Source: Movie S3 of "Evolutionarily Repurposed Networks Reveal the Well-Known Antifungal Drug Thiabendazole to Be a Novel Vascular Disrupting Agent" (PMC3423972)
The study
The authors take thiabendazole (TBZ), an oral antifungal and deworming drug picked out from yeast chemical-genetic data, and test what it does to blood vessels in Xenopus embryos, cultured human endothelial cells and mouse tumour xenografts.

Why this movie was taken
It is a drug addition and washout experiment in a living transgenic kdr:GFP Xenopus laevis embryo. GFP (green) is driven by a kdr enhancer/promoter fragment and marks vascular endothelial cells; other tissue is dark. TBZ is used at 250 µM (in related experiments, in 1% DMSO from about stage 41) and is later removed by washout. Single panel, time-lapse confocal fluorescence. The first frame is labelled "t=0 (Begin TBZ)". The frame interval, the total duration and the moment of washout are not given in the caption; look for printed labels. No scale bar is visible in the first and last frames.

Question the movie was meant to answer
What do the GFP-labelled vessels and their cells do, if anything, while the drug is present and after it is washed out?

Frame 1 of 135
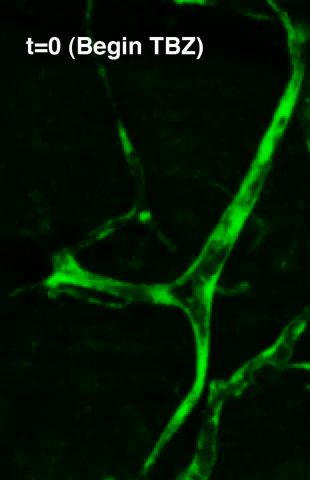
These are living blood vessels in a Xenopus embryo, built from endothelial cells that switch on the kdr (VEGF receptor-2) enhancer and so carry GFP. Flattened endothelial cells join edge to edge around a lumen, and junctions, the cytoskeleton and adhesion to matrix hold them in that tube against tension and flow, while sprouting tip cells extend the network. TBZ disrupts microtubules in fungi. The experiment asks whether it also affects endothelial cells in an animal, and whether any effect reverses after washout.

At the moment the drug goes on, the network is connected and the cells are well spread. The thick trunk and its three-way junction have bright margins around a darker core, as expected of endothelium wrapped around a lumen, and the brighter patches along the wall are probably thicker cell bodies or overlapping cells. The walls run smoothly through the branch point without a gap. Thinner branches form a loop onto the end of the side arm and look like young or narrow connections, and short blunt processes beside the trunk are probably sprouts. A small, bright, rounded body sits at the bend of the loop and gives off a faint strand that points at the trunk but cannot be followed all the way, so compact bodies and incomplete links already exist at baseline. Blood flow cannot be judged, because only endothelium is labelled.

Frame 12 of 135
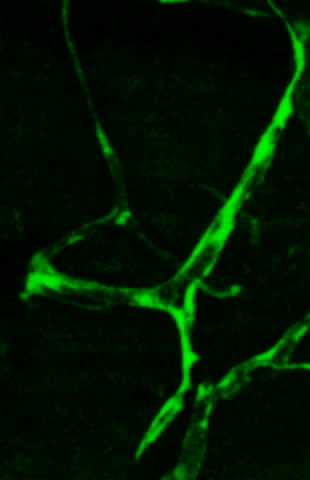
The endothelial walls have begun to lose their smooth, spread form, although the network remains largely connected. The trunk has narrowed and its margin has become uneven. Below the three-way junction, the daughter vessel has thinned, put out a blunt lateral protrusion and pinched at its bend, beyond which its wall forms two strands around a dark slit. At the junction, the wall on the sprout side is now notched and partly separated from the trunk margin, so cells there have probably retracted or rearranged. The fine process at the end of the side arm is no longer visible, while the short sprout beside the trunk persists.

In other endothelial cells, microtubule loss releases GEF-H1, activates RhoA and raises actomyosin contractility; TBZ may be acting this way here. Lost flow, lumen collapse or ordinary remodelling could also contribute. The opening image was held still, so the apparent abruptness gives no rate, and the general displacement of the vessels probably reflects embryo growth or movement, not endothelial migration.

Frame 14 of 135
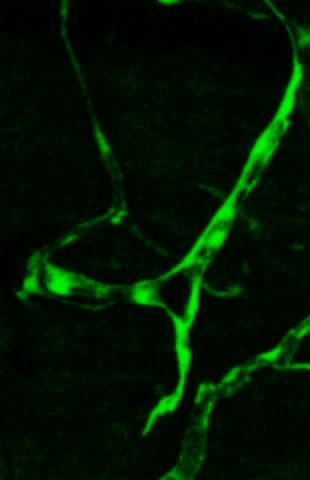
Endothelial cells at the three-way junction are pulling apart into separate cords. The faint wall that bridged the branch point has given way to a dark triangular opening, framed by thin strands, and the notch seen earlier on the sprout side is now one edge of it. The cell at the base of the side arm has gathered into a compact body still tethered to both neighbours, and at the arm's far end a dark gap now separates two bright masses. This looks like cells retracting from one another while residual attachments hold, as raised contractility would predict, though RhoA and tension are not measured. The wall there could also have thinned below detection.

In the daughter vessel, the slit has closed into a solid strand, its tip has drawn back and its lateral protrusion has flattened, consistent with local lumen collapse and retraction, although a focus shift could contribute. The neighbouring vessel barely changed, so the response is uneven across the network.

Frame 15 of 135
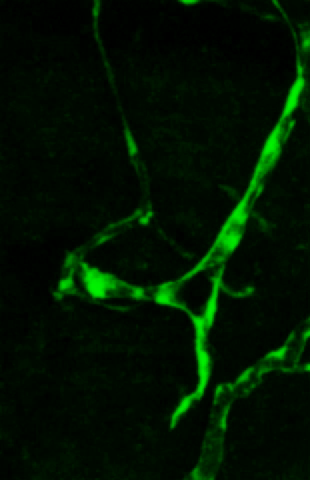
Endothelial cells around the opened branch point are continuing to separate, now mostly at their remaining attachments. The cord on the trunk side of the triangular opening has thinned where it leaves the trunk, and its lower end, which had merged smoothly into the daughter vessel, now tapers alongside it with a groove between them. That cell is probably sliding or peeling off its neighbour while still in contact, as expected if cortical tension is working against the junctions, though neither is labelled. In the side arm, a compact focus has appeared beside the rounded cell body, joined to it by a faint bridge, so more cytoplasm is probably gathering as cells withdraw. The daughter vessel's free tip has drawn back slightly.

The loop looks narrower, but the separate neighbouring vessel shifts with the same side-to-side compression, so much of this is probably tissue movement or tilt rather than vessel contraction. The short sprout persists.

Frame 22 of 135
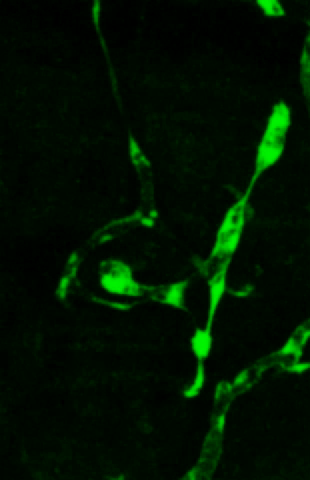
The network is now breaking into separate pieces as endothelial cells round up and lose contact with one another. The trunk's upper end lets go of the vessel above and draws back into a dense club, tied to the rest of the trunk by a thin tether, while the severed end of the vessel above recoils the other way and begins to compact. At the branch point, the upper cord broke first and left a stub on the trunk, then the lower one thinned to a barely visible thread. The peeling cord I followed earlier briefly separated from the daughter vessel but regained contact, and is now its only clear link. The daughter's cells have gathered into a knobbly ball with a shortened tail, and the side arm's rounded cell has pulled free of the far-end cells. The loop's faint strand toward the trunk, present from the start, drops out of view except beside the stub.

Recoil on both sides of a break fits cortical contraction overcoming junctions and matrix adhesion, probably through RhoA and myosin. Compaction probably explains the brighter GFP, since the labelled area shrinks by about a fifth from its starting value, and the intact bodies give no clear sign of death. The neighbouring vessel and short sprout persist, so sensitivity differs locally.

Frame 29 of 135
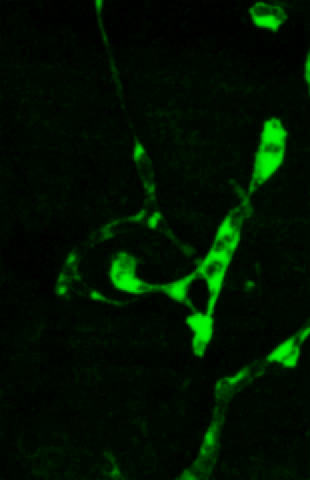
The endothelial cells are still rounding up, but they can also remake contacts, so the network is not simply falling apart. The daughter vessel's tail shortens steadily into its knobbly cell mass, which becomes more irregular and lobed, as expected if cortical contraction continues where matrix anchorage has failed. The severed end of the vessel above the trunk closes up into an isolated, ring-like body, a piece of endothelium cut off from both sides.

At the branch point the trend reverses: the side arm's cell reconnects to the trunk through a tapered bridge that thickens, and the lower thread strengthens, closing the opening into a smaller triangle. Residual processes or junctions probably re-engaged there, helped by the cells being drawn closer, though no lumen is evident. So the earlier break of the upper cord was not permanent.

The short sprout has dwindled to an isolated spot, probably by retraction or fragmentation. The loop's faint strand toward the trunk, visible at the start and then lost from view, returns along most of its length in a single step. A strand that had thinned below detection or left focus explains that better than new growth. The neighbouring vessel, previously resistant, now has a compacted cell and a thinner wall beside it, so the response is probably spreading. No label marks washout, so the reconnection cannot be credited to drug removal.

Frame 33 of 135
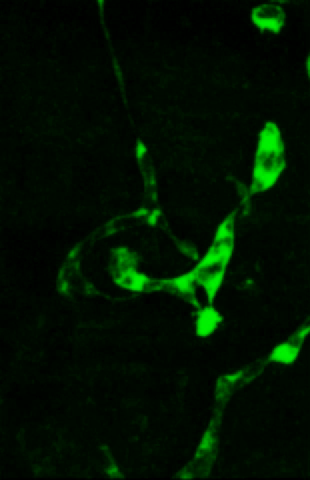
Endothelial cells are contracting into compact bodies in some places while consolidating contacts in others. The daughter vessel's remnant pulls in the last of its tail, pushes out a lobe on the trunk side, briefly becomes two-lobed, then rounds into a ball with short projections. These reversals could be blebbing, in which cortical pressure bulges weakly anchored membrane. In cultured human endothelial cells, microtubule-depolymerising drugs cause blebbing through GEF-H1, Rho and ROCK (PMC7339229). The frames may be too far apart to follow single blebs, however, so slower contraction of one or two rounding cells fits equally well. Early apoptosis can bleb too, but the mass has not fragmented.

At the branch point, the side arm's bridges broaden and merge smoothly with the trunk, shrinking the opening to a slit. Its outer bridge now shows paired margins around a dimmer core, possibly a flattened lumen. So the reconnection I described is being reinforced, while the trunk's upper tether thins almost to breaking.

The loop strand persists and its swollen end nears the trunk, making a passing focus shift less likely. The neighbouring vessel's cell has compacted further, supporting a spreading response. Washout remains unmarked.

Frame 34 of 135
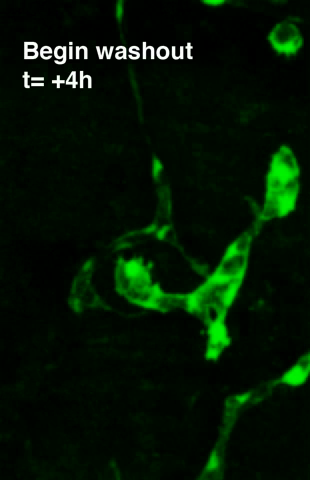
The drug phase ends here. The printed label puts the start of washout at four hours. If the moving frames since drug addition are evenly spaced, each covers about ten minutes, so the branch point opened within roughly 40 minutes and the trunk and daughter vessel were in pieces by about two hours. The lobes I compared with blebs therefore changed over tens of minutes, and single blebs could not have been followed. The branch-point reconnection happened while TBZ was still present. Endothelial cells can evidently re-engage neighbours under the drug, so later reconnection alone will not prove reversal.

Washout cannot yet explain the differences in this frame. The whole network has shifted, probably because the embryo was disturbed during solution exchange, and some time may have passed. The trunk's wall now surrounds larger dark pockets, perhaps remnant lumen or vacuoles, and its upper tether looks thicker and continuous. The daughter vessel's ball has lengthened and joins the trunk more broadly, while the side arm's end mass bears short, knobbly projections, perhaps blebs or retraction fibres. The neighbouring vessel's compacted cell persists, so recovery is not established.

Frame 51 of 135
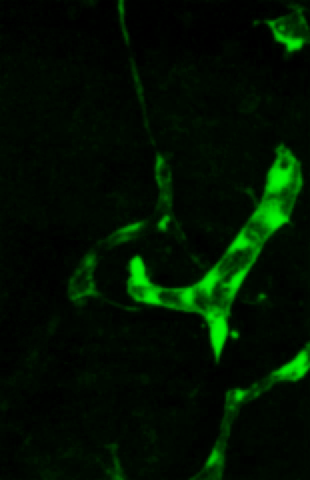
Endothelial cells are now relaxing and re-spreading, the first broad reversal since washout. The image was held still after the label, so these changes come later, within about an hour if the earlier frame spacing still applies. The trunk's thin upper tether widens first, then merges with the dense club into one smooth-walled tube with dark pockets that may be lumen. At the branch point the small hole closes. The side arm's end mass loses its knobbly projections and narrows to a finger, while the daughter vessel's lumpy remnant draws into a pointed tip, leaving a small knob beside it that loses its visible stalk.

The isolated round cell, the remnant of the vessel above the trunk, becomes angular and extends fine processes, and the neighbouring vessel's compacted cell elongates. Such re-spreading in separate places goes beyond the local reconnection seen under TBZ. In the study's companion TBZ movie, rounded cells accumulate and stay round to its end, so drug removal is the likeliest cause. Cultured endothelial cells begin regrowing microtubules within minutes of washing out another depolymeriser (PMC5898915), so regrowth could precede this change: GEF-H1 would be recaptured and RhoA-driven contractility would fall. Recovery is partial: the loop's strand to the trunk fades, and the daughter vessel remains a stump.

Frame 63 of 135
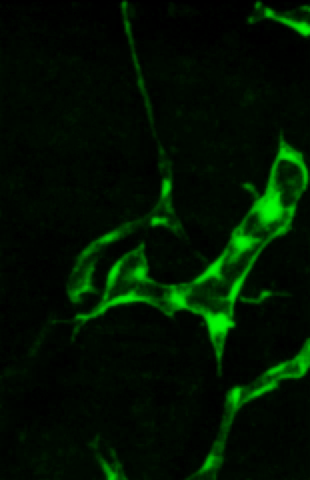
Endothelial cells have moved beyond relaxing and are now spreading and exploring, as sprouting cells do. At the end of the side arm, the finger first fans out into a ragged-edged sheet. Its outer corner then steadily extends a tapering process past the loop's swollen end, finally splitting into fine filopodia-like branches. This protrusion has a direction, which passive loss of contractility would not explain; regrown microtubules probably help polarise the cells and support Rac-driven actin protrusion, though neither is labelled.

The trunk's dark core widens between thin, smooth margins, leaving discrete bright cell bodies, consistent with flattening cells and a reopening lumen. Its upper end, compact until late, quickly opens into a rim with a pointed process, though a focus shift may exaggerate this. Beyond it, the isolated cell flattens from its rounded form into a long, pointed one with short branches at its tip, so even a detached cell can re-spread. A fine process beside the lower trunk lengthens from the spot left by the short sprout. The daughter stump's tip sharpens, and its adjacent knob rejoins the wall at the stump's corner, so it was probably still attached by a fine thread and not a lost fragment. Recovery therefore involves new outgrowth from surviving cells, but the daughter vessel is still not reconnected.

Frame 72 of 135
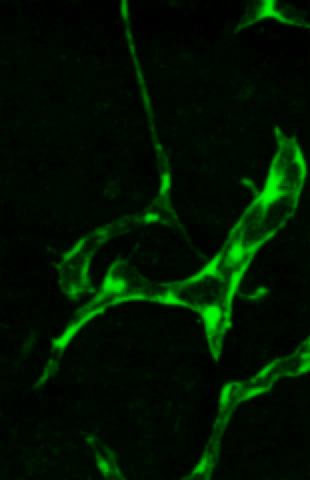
Endothelial cells at the side arm's end have turned exploratory probing into directed outgrowth. Of the two fine branches, the outer one running beneath the loop's swollen end withdraws, while the other, heading away from the trunk, lengthens, thickens and fills with cytoplasm. The pointed sheet behind it then rounds down and keeps only thin spikes. This competition between protrusions resembles tip-cell behaviour in other sprouting vessels. In cultured endothelial cells and zebrafish, stabilised microtubules are needed for protrusions to persist (PMC5898915), so regrown microtubules probably hold the winning front while contraction withdraws the rest.

Spreading is also widespread. The loop's swollen end flattens into a broader, dim-centred sheet with fine processes. The trunk's upper rim opens into two points, and the isolated cell beyond it puts out filopodia, then broad, tapering processes. The loop's faint strand to the trunk gradually becomes continuous, so its earlier fading was not permanent loss. The trunk's dense bodies slim as its core stays open. Recovery remains uneven: the daughter stump gains a dim core but its tip shortens, and the process beside the lower trunk loses its fine extension.

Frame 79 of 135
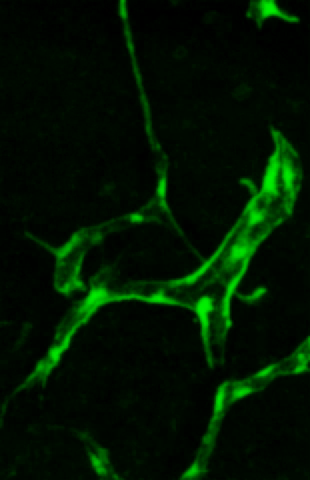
Surviving endothelial cells are now sprouting with cell bodies following the leading processes, and tube shape is returning behind them. At the side arm's end, the tip briefly frays into short filopodia, then lengthens as one long process. The dense knot behind it spreads forward into a broader stalk with a dim core, while the old pointed sheet near its base thins. The loop's end sends a single filopodium away from the trunk that persists and thickens at its base, and the loop's strand to the trunk strengthens.

The daughter stump changes from a solid point to two parallel walls around a dark core, extending slightly toward the neighbouring vessel without touching it. This probably reflects cells rearranging around a reopening lumen, though flow remains unknown. In the trunk, a dense mass elongates along the wall and resolves into separate bodies, as migrating cells would; division cannot be excluded without a nuclear label. Recovery still includes reversals: the isolated cell beyond the trunk pulls in its broad processes and becomes compact again, leaving that break unrepaired.

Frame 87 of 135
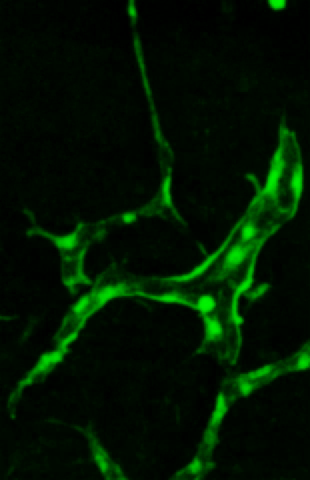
Endothelial cells are now following their leading processes and widening the vessel remnants behind them. The daughter stump first reaches a pointed extension toward the neighbouring vessel, then broadens into a wide, dark-cored tube with a frayed edge. By the end only a narrow gap with faint signal separates the two vessels, so contact may be forming but is not established. At the stump's corner, one elongated mass resolves into two bodies, one strikingly round. That could be a cell moving away from its neighbour or a division, which GFP alone cannot settle.

The loop's filopodium forks and its base fills with a compact body, while the side arm's fine tip shortens and thickens, suggesting cytoplasm advancing into both sprouts. In contrast, the loop's strand to the trunk thins progressively and breaks, so its earlier strengthening did not last; this resembles pruning. The isolated cell abruptly draws in its processes as it slips to the field's edge, where only a rounded part stays visible. Retraction or drift out of view explains this as well as mitotic rounding would, and it is no evidence of stress.

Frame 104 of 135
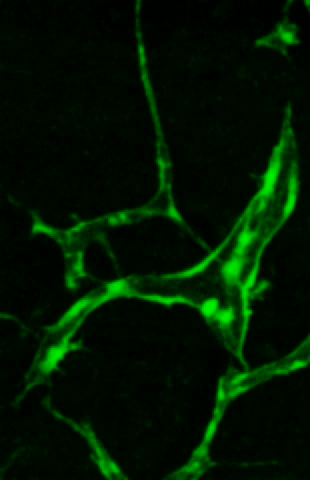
Endothelial cells are now rebuilding links between the separated remnants, which goes beyond local sprouting. The daughter stump's broad frayed end steadily narrows to a point and reaches the neighbouring vessel, the first apparent contact between them. Whether it is a junction or lumen-bearing link is unknown; overlap in depth could mimic it. The loop's broken strand to the trunk quickly becomes continuous and persists, so my pruning reading was premature. A second fine strand from the loop also reaches the side arm.

At the side arm's end, the long tip thins and breaks into beads, while the dense body behind it grows side spikes. Meanwhile a vessel below extends a process that nearly meets it. Filopodia probably find partners and re-form VE-cadherin contacts, though neither step is labelled.

The isolated rounded cell re-spreads into a spiky star as one body, so division or death is unsupported. The neighbouring vessel's dense cells flatten between clearer paired walls, consistent with a recovering tube.

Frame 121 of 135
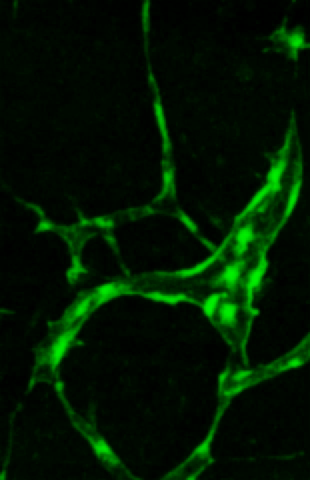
Endothelial cells are now consolidating some new contacts, turning filopodial links into cellular bridges, while letting others go. The side arm's end meets the process from the vessel below early on, and that thin join persists and strengthens late, appearing to close a ring through trunk, daughter vessel and neighbouring vessel. Nearby contacts do not hold. The side arm's outer tip lengthens until it faintly touches a second process rising from below, then thins and parts from it. Another fine process, which had reached the side arm from beyond the field at the start, draws back. So tips are still testing partners and keep only some.

The loop's strand to the trunk thickens steadily as a dense swelling at its base lengthens into it, and its finer link to the side arm strengthens. On the long branch above the loop, another swelling moves gradually toward the loop. Both look like cell bodies or cytoplasm advancing along existing processes, the step that would convert a tether into a vessel; regrown microtubules probably support this polarised movement.

Repair remains incomplete. The daughter vessel's link is strongest soon after contact and then dims to about half, no lumen is evident in the new bridges, the trunk's upper end remains a blind point, and the isolated spiky cell has joined nothing.

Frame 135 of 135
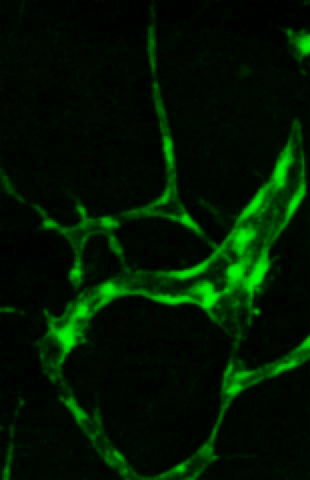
Endothelial cells are now turning one thin bridge into something tube-like, while other links stay tentative. At the side arm's end, the ragged tip gives up its outer spike and rounds into a dim-cored front that broadens onto the bridge from the vessel below. That bridge's dense body spreads out, leaving paired margins around a darker core, probably flattening cells and an early lumen, though no flow marker tests this.

At the daughter vessel's base, the two dense bodies converge into one at the trunk corner, leaving a wide, thin-walled segment. They probably overlap through cell movement within the wall, and the earlier division reading gains no support. Its link to the neighbouring vessel thins to a thread but holds.

The swelling in the loop's trunk strand retreats toward the loop, so its advance was not lasting, while another enters the finer link. Regrown microtubules probably support this shuttling. By the end, washout has been followed by substantial reassembly, but the trunk's upper end and the isolated cell remain unconnected.

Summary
Endothelial cells hold a vessel together by spreading around a lumen and balancing contractile tension against junctions and matrix adhesion. At t=0 (frame 1), the trunk, side arm and daughter vessel were continuous and well spread. Under TBZ, the cells retracted, opened the branch point (frame 14), then compacted into rounded bodies joined by threads or separated (frame 22). The vessel above the trunk broke away too and became an isolated round cell. Some contacts re-formed before washout, which the printed label places at four hours (frame 34). Even spacing would give about ten minutes per frame, so opening took roughly 40 minutes and break-up about two hours. No later times are printed.

After washout, the cells re-spread and smooth walls returned (frame 51). They then sent out filopodia and directed sprouts, reopened dark-cored segments (frames 63–79) and linked separated vessels (frames 104–135). Labelled area in the field fell by about a quarter under the drug and ended about a third above its start, partly perhaps through growth. Microtubule loss probably raised RhoA-myosin contractility, as other depolymerisers do in cultured endothelium (PMC7339229, PMC7303175), and regrowth probably relaxed the cells and restored polarised protrusion. GFP shows cell shape and not these molecules. Dark cores suggest lumens, but flow was not tested.

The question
While TBZ is present, labelled endothelial cells retract, round up and disconnect, breaking an established vessel into pieces (frames 12–33, clearest at 22). After washout, surviving cells re-spread (frame 51), sprout (frames 63–79) and rebuild links (frames 104–135). The movie answers the descriptive question clearly: disassembly is followed by substantial but incomplete recovery. The trunk's upper end is still blind at frame 135.

Alone, this single region without controls only partly answers whether TBZ and its removal are the causes, and some contacts re-formed under TBZ. The companion movies strengthen both points. Untreated vessels extend and occasionally lose thin strands but do not round up en masse. In the TBZ movie, rounded cells accumulate and never re-spread. These are other embryos, with no printed times. Mechanism and restored blood flow remain untested.

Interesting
First, recovery builds a different network. By frame 135 the side arm and daughter vessel join vessels they did not visibly join in frame 1, apparently closing a ring. Repair may follow available partners more than the old route. Untreated vessels in the companion movie also form new cross-links, so ordinary sprouting may account for part of this. I am fairly confident of the new layout, less so of true junctions, since the daughter's link fades to a thread. Depth stacks, VE-cadherin imaging and injected dye would test this.

Second, branch-point cells reconnected before washout (frames 23–33). Adhesion may survive TBZ, with contraction drawing cells back into contact, or cells may adapt. I am moderately confident, since focus could contribute. Continuous TBZ with junction and myosin reporters would separate these.

Third, the thick trunk broke while the thin loop and neighbouring vessel largely persisted (frame 22). In the companion TBZ movie, several long parallel vessels likewise outlast the links between them. Tension, flow, matrix support or maturity may set sensitivity. The difference is clear, but its cause is a guess. Comparing many vessels after measuring flow, and cutting them by laser to measure recoil, would test it.

